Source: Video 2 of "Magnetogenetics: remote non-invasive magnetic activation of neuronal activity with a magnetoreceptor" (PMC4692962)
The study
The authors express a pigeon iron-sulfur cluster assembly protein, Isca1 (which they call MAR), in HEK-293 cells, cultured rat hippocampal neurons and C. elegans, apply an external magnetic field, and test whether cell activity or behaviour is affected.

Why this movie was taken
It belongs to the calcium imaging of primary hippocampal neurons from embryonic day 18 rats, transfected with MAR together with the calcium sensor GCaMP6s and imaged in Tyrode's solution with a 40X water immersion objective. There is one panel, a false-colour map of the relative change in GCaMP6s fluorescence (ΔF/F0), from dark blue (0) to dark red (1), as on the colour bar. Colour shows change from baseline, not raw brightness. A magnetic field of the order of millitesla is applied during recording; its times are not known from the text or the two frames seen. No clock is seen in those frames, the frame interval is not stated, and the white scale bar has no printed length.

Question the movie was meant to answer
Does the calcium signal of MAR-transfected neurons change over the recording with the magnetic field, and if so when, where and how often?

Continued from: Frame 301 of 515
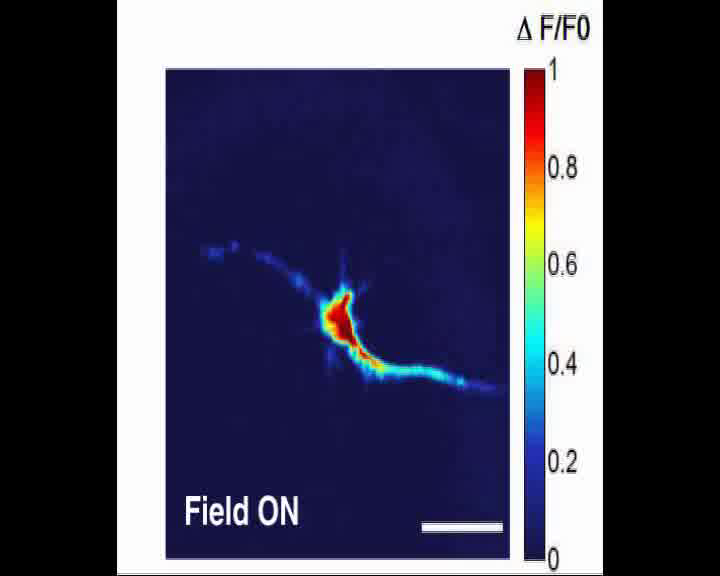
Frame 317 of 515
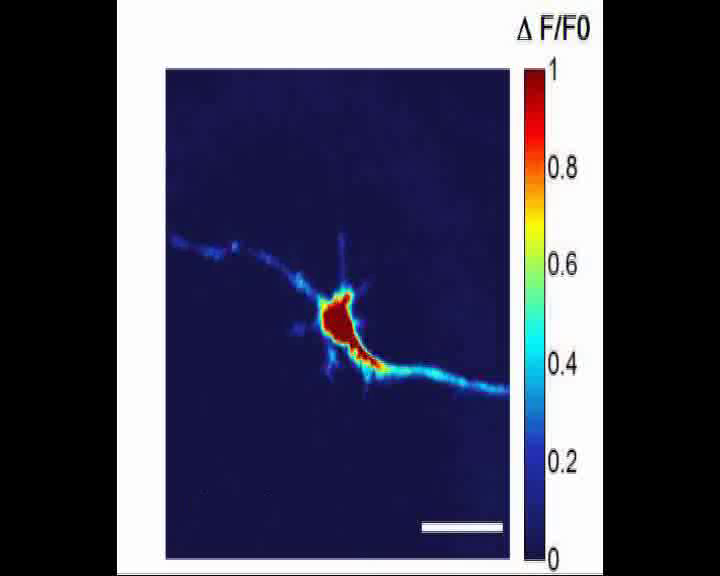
The neuron takes in a further load of calcium across nearly all its compartments, and its soma is still fully loaded when the magnetic field goes off at frame 316, again 50 frames after it came on. GCaMP6s reaches the map's ceiling through the soma by frame 304, and the dendritic core climbs back to about 0.9-1 by frame 309, so the recovery I described at frame 301 was only a brief dip. A dendrite that clears quickly needs fresh entry to rise again, which suggests a second bout of firing or store release.

The side process lights again out to the edge of the view, the beaded process extends to the opposite edge at 0.1-0.2, and several short processes around the soma appear. Recruitment this broad fits spikes invading the whole arbor.

The part of the soma at the ceiling keeps widening until about frame 313 and then holds, though saturation hides changes above 1. The near part of the side process and an outer bead have already begun to slip by about a tenth to a fifth, so entry may be tapering in places. Unlike in the first transient, the soma showed no decay before field removal, so the coming frames test more directly whether its calcium falls afterward.

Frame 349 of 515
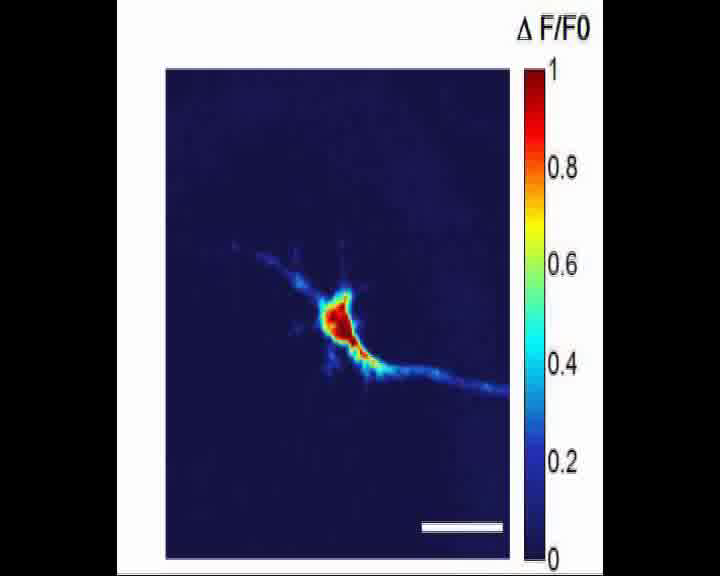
The neuron has begun clearing its second calcium load with the field off, in the soma as well as in its thin processes. The part of the soma at the map's ceiling starts to shrink in the first image recorded after field removal, loses more than a third by frame 333 and about two thirds by frame 349, when patches of the soma read about 0.9. GCaMP6s in the near part of the side process falls from almost 0.4 to about 0.25, its far part holds until about frame 333 before dimming, the beaded process loses its far end, and the dendritic core narrows and dims at its outer end. Saturation may hide an even earlier somatic fall.

The decline starts close to field removal, but gradually, and the processes had begun to slip before it. It is also much slower than the first transient, where the soma lost about 70% within 16 frames after the field went off, so the quicker decay I noted then is not a repeatable effect of removal. A larger load that strains pumps and exchangers, calcium returning from mitochondria, or tapering firing could all prolong recovery. One faint, short process beside the beaded one appears by frame 338 and persists, perhaps a little late local entry.

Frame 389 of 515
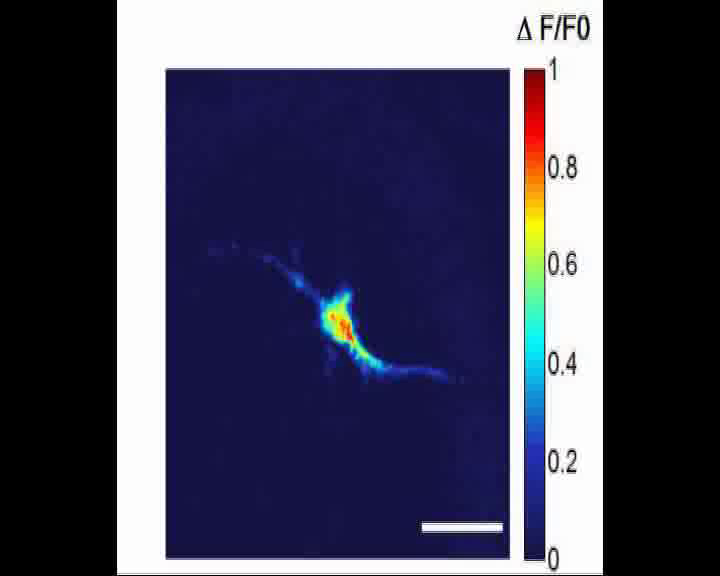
The neuron keeps clearing its second calcium load with the field off, and its soma has now left the map's ceiling altogether. GCaMP6s leaves the ceiling around frames 362-373, and by frame 389 the soma is mostly at 0.6-0.8, the dendritic core at about 0.4-0.6. This smooth decline, with no new rise in either, fits pumps and exchangers steadily outpacing entry. It remains far slower than the first recovery, so high calcium outlasts the field by more than 70 frames; slow clearance or tapering firing explains this without a channel still held open.

The side process fades from its far end inward, perhaps because its thinner distal part clears faster or drops below detection sooner. The beaded process behaves differently: its near bead holds at about 0.25-0.3, and faint spots return farther out, below about 0.15, so weak local entry or slower clearance may persist there.

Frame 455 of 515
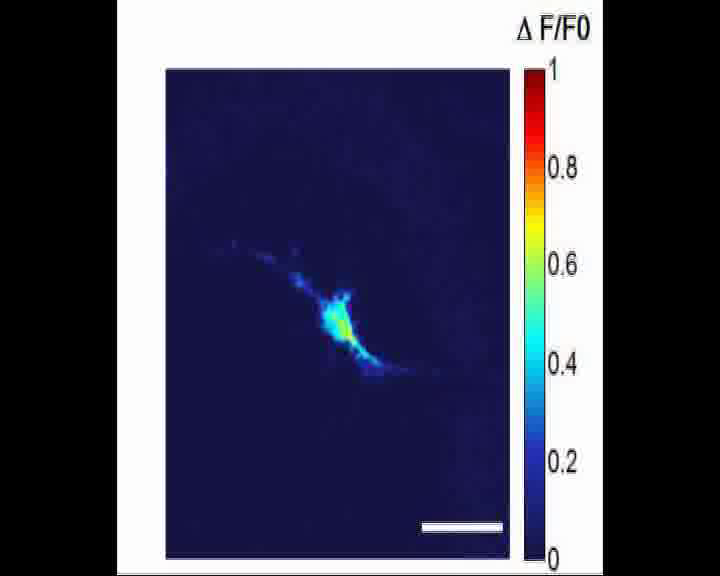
The neuron keeps clearing its second calcium load with the field off, but ever more slowly, and it is still far from rest. GCaMP6s at the soma-dendrite junction falls from about 0.8 to 0.65 by frame 422, then only to about 0.55-0.6 by frame 455; the rest of the soma settles near 0.4-0.5. The side process holds a thin trace until frame 444, then nearly vanishes.

After the first transient, this soma dropped from similar levels to about 0.2 within some 16 frames, so sensor kinetics cannot explain today's tail. Large load alone, which I offered earlier, is also weaker now that the signal is back in that range. More likely, calcium keeps leaking in from mitochondria, stores or sparse firing, or extrusion itself has been impaired, perhaps by sodium build-up or low ATP.

The near bead of the opposite process hovers around 0.2-0.25 without a clear new rise, which fits slow local clearance or weak continuing entry. With the field long off, none of this requires a field-held channel.

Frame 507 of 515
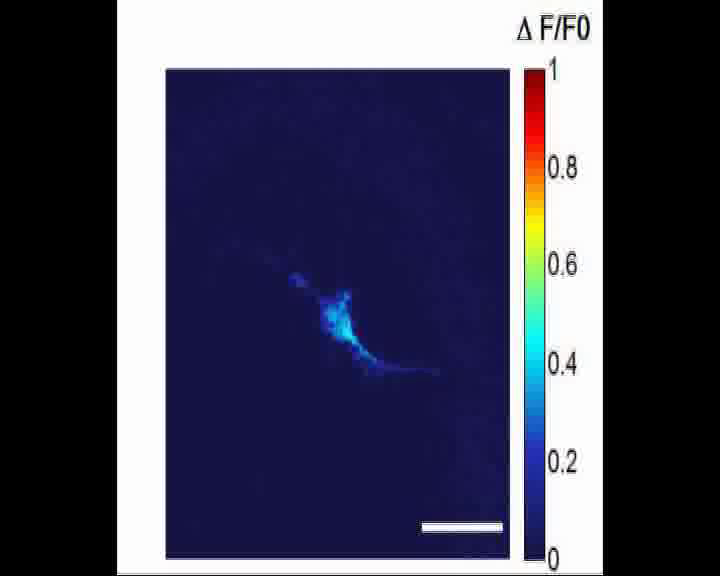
The neuron keeps clearing its second calcium load with the field off, so extrusion still works, but it will probably not reach rest before the recording ends. GCaMP6s at the soma-dendrite junction falls from about 0.6 to 0.4, and much of the remaining soma to 0.25-0.35. The soma loses nearly 40% of its signal here, against less than 10% from frame 422 to 455, so the slowing I described was temporary and lasting damage to the pumps is less likely; a late bout of entry that has now ended would fit. Recovery is still about seven times slower than after the first transient, which fits continued leak from mitochondria or sparse firing.

The side process, which I said had nearly vanished, shows a thin trace of about 0.1 from frame 481 onward, perhaps weak local entry or a small focus shift. Outer spots of the opposite process return faintly around frames 460-475 and fade again, and its near bead dims and partly returns, within its earlier flicker.

Two field periods each contained one large rise in this cell, and no comparable rise began without the field. That association is suggestive, but two trials in one neuron cannot show that MAR or the field caused it.

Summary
Rat hippocampal neurons keep cytosolic calcium low. Depolarisation normally admits it through channels, stores may add more, and pumps and exchangers remove it; GCaMP6s reports the balance. One neuron is quiet until the field label appears at frame 101. Faint strands at frame 1 lie where its beaded process later lights, so they were probably part of this cell, contrary to my early doubt.

A faint somatic signal appears at frame 102, and the first transient rises steeply at 117, peaks above 0.9 at 122, and is falling before the field goes off at 151. It reaches baseline by about frame 222. The label returns at 266; faint patches appear at 268, and a larger transient is steep by 273, reaching the map's ceiling through the soma by frame 304. The field goes off at 316, and the soma starts a slow decline within the next recorded image or two, still near 0.3-0.4 at frame 507. Firing probably drove both loads, though voltage was not recorded and store release may have contributed.

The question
The movie answers partly. The calcium signal changes twice, once in each 50-frame field period, in the same neuron's soma, proximal dendrite and processes. The steep rises follow the label by 16 and 7 frames, and in both a weak signal is clear in the first image recorded after it; a barely detectable hint in the image before the first label leaves that start slightly uncertain. New images come about every five frames, of unknown real duration. No comparable rise begins in the field-off stretches (before 101, 151-265, and after 316). Removal does not clearly end either response: the first was already falling, and in the second the soma began to fall just after removal but far more slowly, while some processes had slipped earlier. This is a suggestive association, but two trials in one cell, without a MAR-free neuron or sham switching, cannot exclude spontaneous bursts or switching artefacts, or show that MAR is responsible. Another group found no field response in MAR-expressing hippocampal neurons and saw spontaneous calcium oscillations unrelated to the field (PMC5352684); the original authors attribute that failure to weak expression (PMC6240619).

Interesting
1. The proximal dendrite reaches its first peak before the soma in both transients (frame 122 versus about 137, and 278 versus 304 or later), although the faintest early signal was already in the soma. In cultured hippocampal neurons, depolarisation raises calcium first in dendrites and later in the soma's centre and nucleus (PMC9795003). Dense calcium channels, synaptic input or store release could add to this. I am fairly sure of the order, unsure of the cause. Fast imaging with patch recording, then blocking calcium channels, glutamate receptors or stores separately, would test it.

2. The second load is larger and clears roughly seven to tenfold more slowly than the first for most of its decline, even at similar levels (frames 152-172 versus 349-507), with a near-pause at 422-455. Mitochondrial calcium return, continued sparse firing or temporarily impaired extrusion could prolong it. The difference is clear, but seen once. Voltage recording, blocking mitochondrial sodium-calcium exchange, and repeated electrical stimulation without a field would distinguish these.

3. The beaded process lights at recurring spots in both transients, and its bead nearest the soma still holds calcium at frame 507. These may be varicosities with mitochondria or stores, or simply thicker stretches. I am moderately sure the sites recur, unsure what they are. Axon, dendrite and mitochondrial markers, with a volume-filling dye, would help.

